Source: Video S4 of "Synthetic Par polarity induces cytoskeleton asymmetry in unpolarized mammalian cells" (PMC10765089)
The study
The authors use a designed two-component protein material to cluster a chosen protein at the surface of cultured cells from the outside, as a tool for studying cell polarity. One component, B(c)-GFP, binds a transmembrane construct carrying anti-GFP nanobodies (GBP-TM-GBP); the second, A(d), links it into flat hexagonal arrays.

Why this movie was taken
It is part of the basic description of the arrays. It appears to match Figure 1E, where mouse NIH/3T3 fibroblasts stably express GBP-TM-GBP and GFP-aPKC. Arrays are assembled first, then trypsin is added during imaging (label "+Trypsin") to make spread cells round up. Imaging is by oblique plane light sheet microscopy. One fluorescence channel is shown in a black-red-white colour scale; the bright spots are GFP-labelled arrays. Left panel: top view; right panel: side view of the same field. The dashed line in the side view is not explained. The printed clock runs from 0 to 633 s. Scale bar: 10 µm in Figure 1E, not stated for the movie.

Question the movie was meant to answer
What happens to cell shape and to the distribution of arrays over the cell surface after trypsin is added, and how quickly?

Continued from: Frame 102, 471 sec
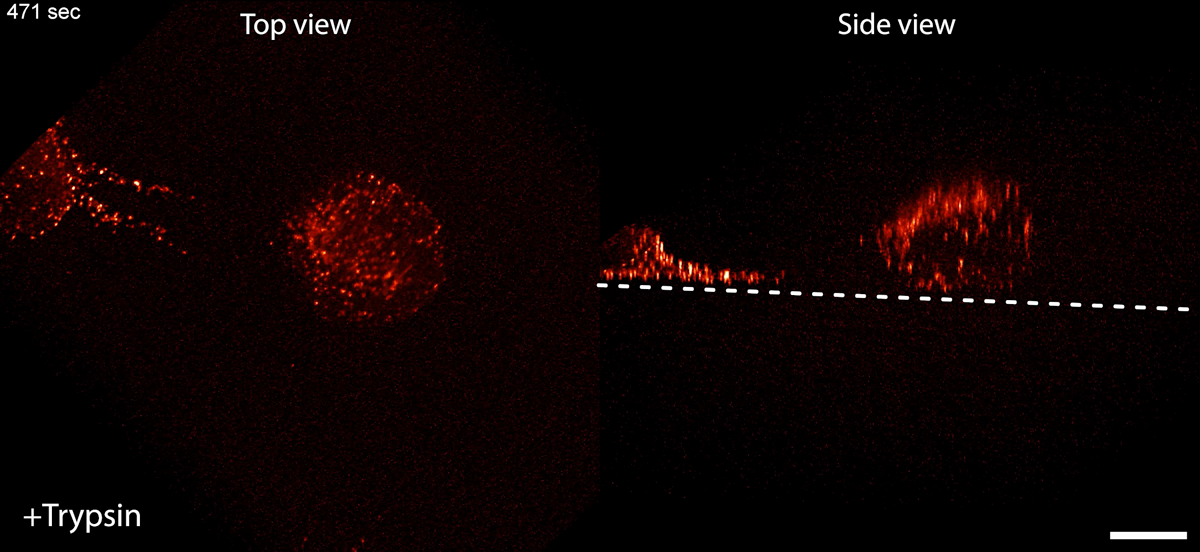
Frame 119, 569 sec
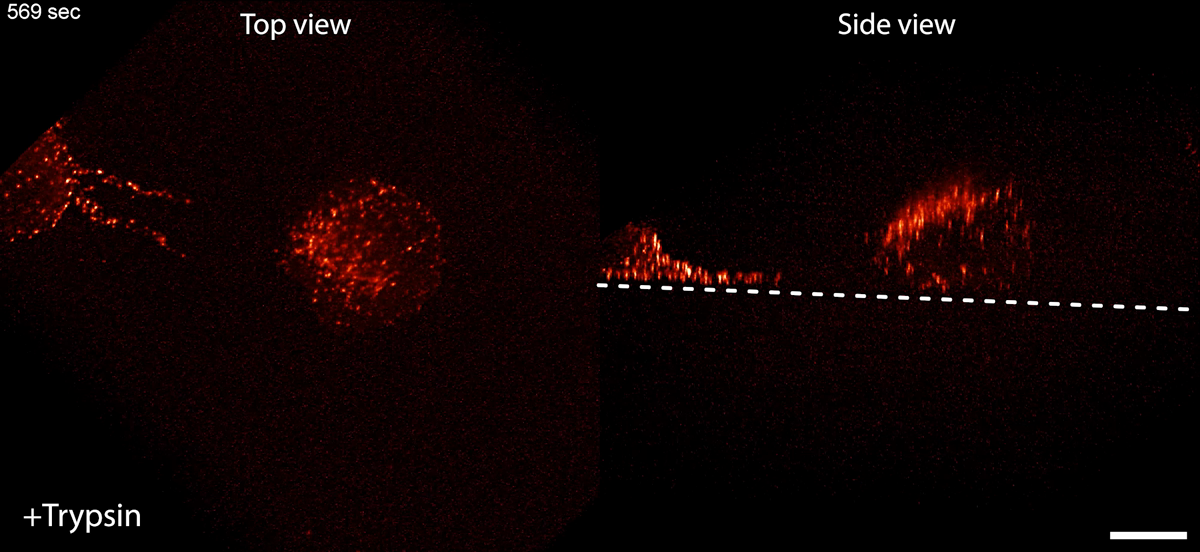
The fibroblast holds its rounded shape while the array cap, until now centred near the top, becomes one-sided. Over 98 s the outline shrinks by less than about 1 µm (if the bar is 10 µm) and the peak does not rise. Yet from about 490-500 s, arrays over the top and far side move toward the neighbour-facing side at roughly 0.01-0.02 µm/s. From above, they crowd into the neighbour-facing half and leave the opposite half sparser.

The direction of travel has therefore changed, from converging on the top to drifting sideways, on a nearly fixed shape. A cortical flow whose centre shifts to one side would do this, though actin is still unseen and some loss to trypsin could add to the asymmetry. A cluster on the underside stays in place, which again argues against whole-cell rolling; residual basal contacts probably hold that membrane. Whether aPKC signalling plays any part cannot be judged here.

The lone array beyond the lobe stays isolated but shifts by about 1 µm in a quick step near 510 s, as if its presumed retraction fibre partly gave way. The neighbour's arm tips remain extended, but arrays on its upper arm keep sliding toward its body, which has risen by over 2 µm since 226 s.

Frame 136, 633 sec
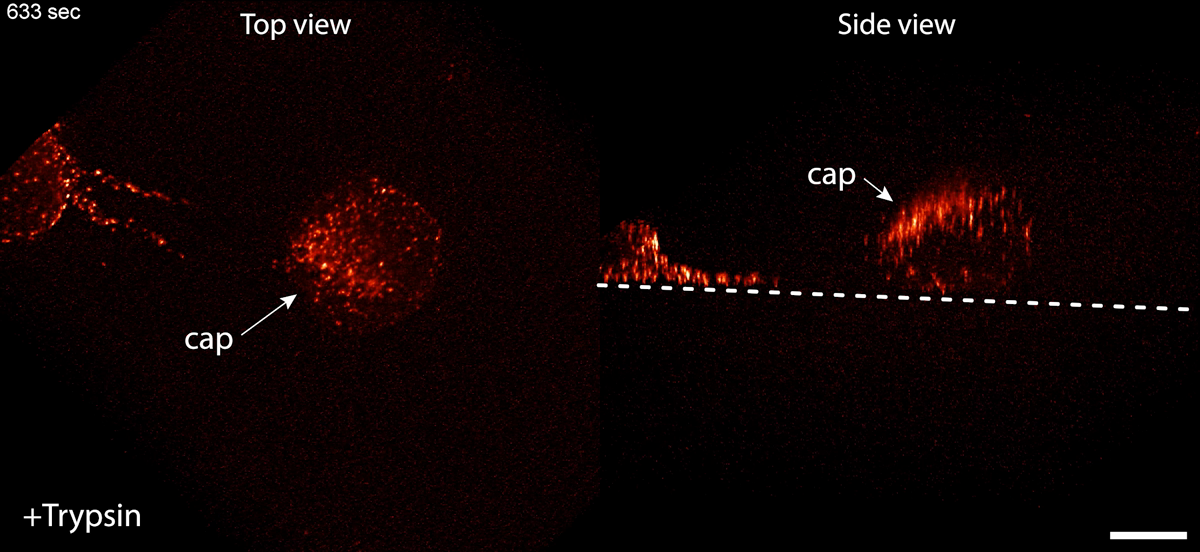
The array cap on the rounded fibroblast consolidates over this last 64 s, and the authors now label it. The cell's outline, peak and underside hardly change, while arrays shift slightly further onto the upper, neighbour-facing shoulder and leave the far half sparse. The shift is now slowing. It remains a broad, incomplete cap of separate spots, with some arrays still along the far edge and on the underside.

The sequence separates three steps. Edge retraction and rounding did most of their work by about 270-350 s, carrying arrays with the membrane; arrays then gathered on the top from about 360 s, and drifted to one side from about 500 s, both on a nearly fixed shape. Flow of the actin cortex remains the likeliest driver of the last two steps. It is not imaged, and uneven loss to trypsin may still add to the asymmetry.

The neighbour's arm tips stay extended while its body stands about 3 µm taller than at 226 s, and arrays on its upper arm have slid about 3 µm toward it. Arrays also line the body edge that faces the fibroblast, but the field cuts this cell off, so whether it forms a cap cannot be judged.

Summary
A spread fibroblast balances contractile tension against integrin adhesions. Trypsin should cut those adhesions, letting cortex and membrane tension round the cell; in HeLa cells, rounding after enzymatic detachment needs ROCK and actin (PMC10165398). Arrays anchored through GBP-TM-GBP report where its surface goes.

At 0 s the cell is flat, with separate arrays scattered over it. At 11 s, with trypsin present, nothing has clearly changed. By 46 s one thin process has shortened by 5-6 µm and others by 1-2 µm (if the bar is 10 µm), and more of the margin follows by 127 s. Retraction speeds up between 151 and 226 s, when the edges lift. By 273 s the cell is compact, and its shape is nearly settled by about 372 s. Its peak has risen by roughly 5 µm, about 2 µm of it between 226 and 273 s.

Until about 350 s, arrays mainly crowd as the membrane beneath them retracts, covering the whole outline. From about 360 s they leave the rim and lower flanks and gather on the top. From about 500 s they drift toward the neighbour-facing side, forming a broad, incomplete cap by 633 s. They move at roughly 0.01-0.02 µm/s on a nearly fixed outline. Cortical flow probably drives this, but actin and myosin are not imaged. The neighbour's body rises by about 3 µm, while its arm tips stay extended.

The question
After trypsin, the spread cell becomes a compact, rounded body within about 4-6 min (compare 0, 127, 273 and 372 s). Arrays first stay distributed all around it, then gather on the top (372 and 471 s), then become one-sided (569 s) and are labelled as a cap at 633 s. Capping therefore starts as rounding finishes and takes about 4 min more.

The movie answers this clearly for one cell's shape and for the order of events. The trypsin label comes on at clock 0, so the times are close to times after addition, but when the enzyme reached the cell is not shown. Capping slows by the end but may be unfinished. The movie does not show the mechanism, generality or any aPKC response, and there is no untreated control.

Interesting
1. Arrays converge on the top first and drift sideways about 2 min later, toward the last-retracting lobe. Late adhesion or leftover membrane there might orient cortical flow; chance could explain it in one cell. Confidence is good for the two steps, low for the link to the lobe. Test by comparing cap direction with the final attachment site in many cells, and by imaging F-actin and myosin while inhibiting myosin II or actin turnover separately: in spread 3T3 fibroblasts, surface-bead transport depends mainly on actin turnover (PMC5299216).

2. A few arrays on the underside stay put while others move. Residual contacts may hold that membrane, or flow may be weak there. Confidence is good for the persistence, low for the cause. Test by imaging an adhesion marker with the arrays, and by rounding cells with EDTA, which would also show whether the cap needs proteolysis.

3. The neighbour starts to rise only after about 226 s and keeps its arm tips extended, yet arrays on its upper arm slide about 3 µm toward its body. Surface arrays may therefore be drawn inward before a cell lets go, either by cortical flow or by membrane pulled into the rounding body. The field cuts this cell off, so its capping cannot be compared. Confidence is moderate for the sliding, low for the cause. Test by following whole neighbouring cells longer, on weak and strong adhesive substrates.

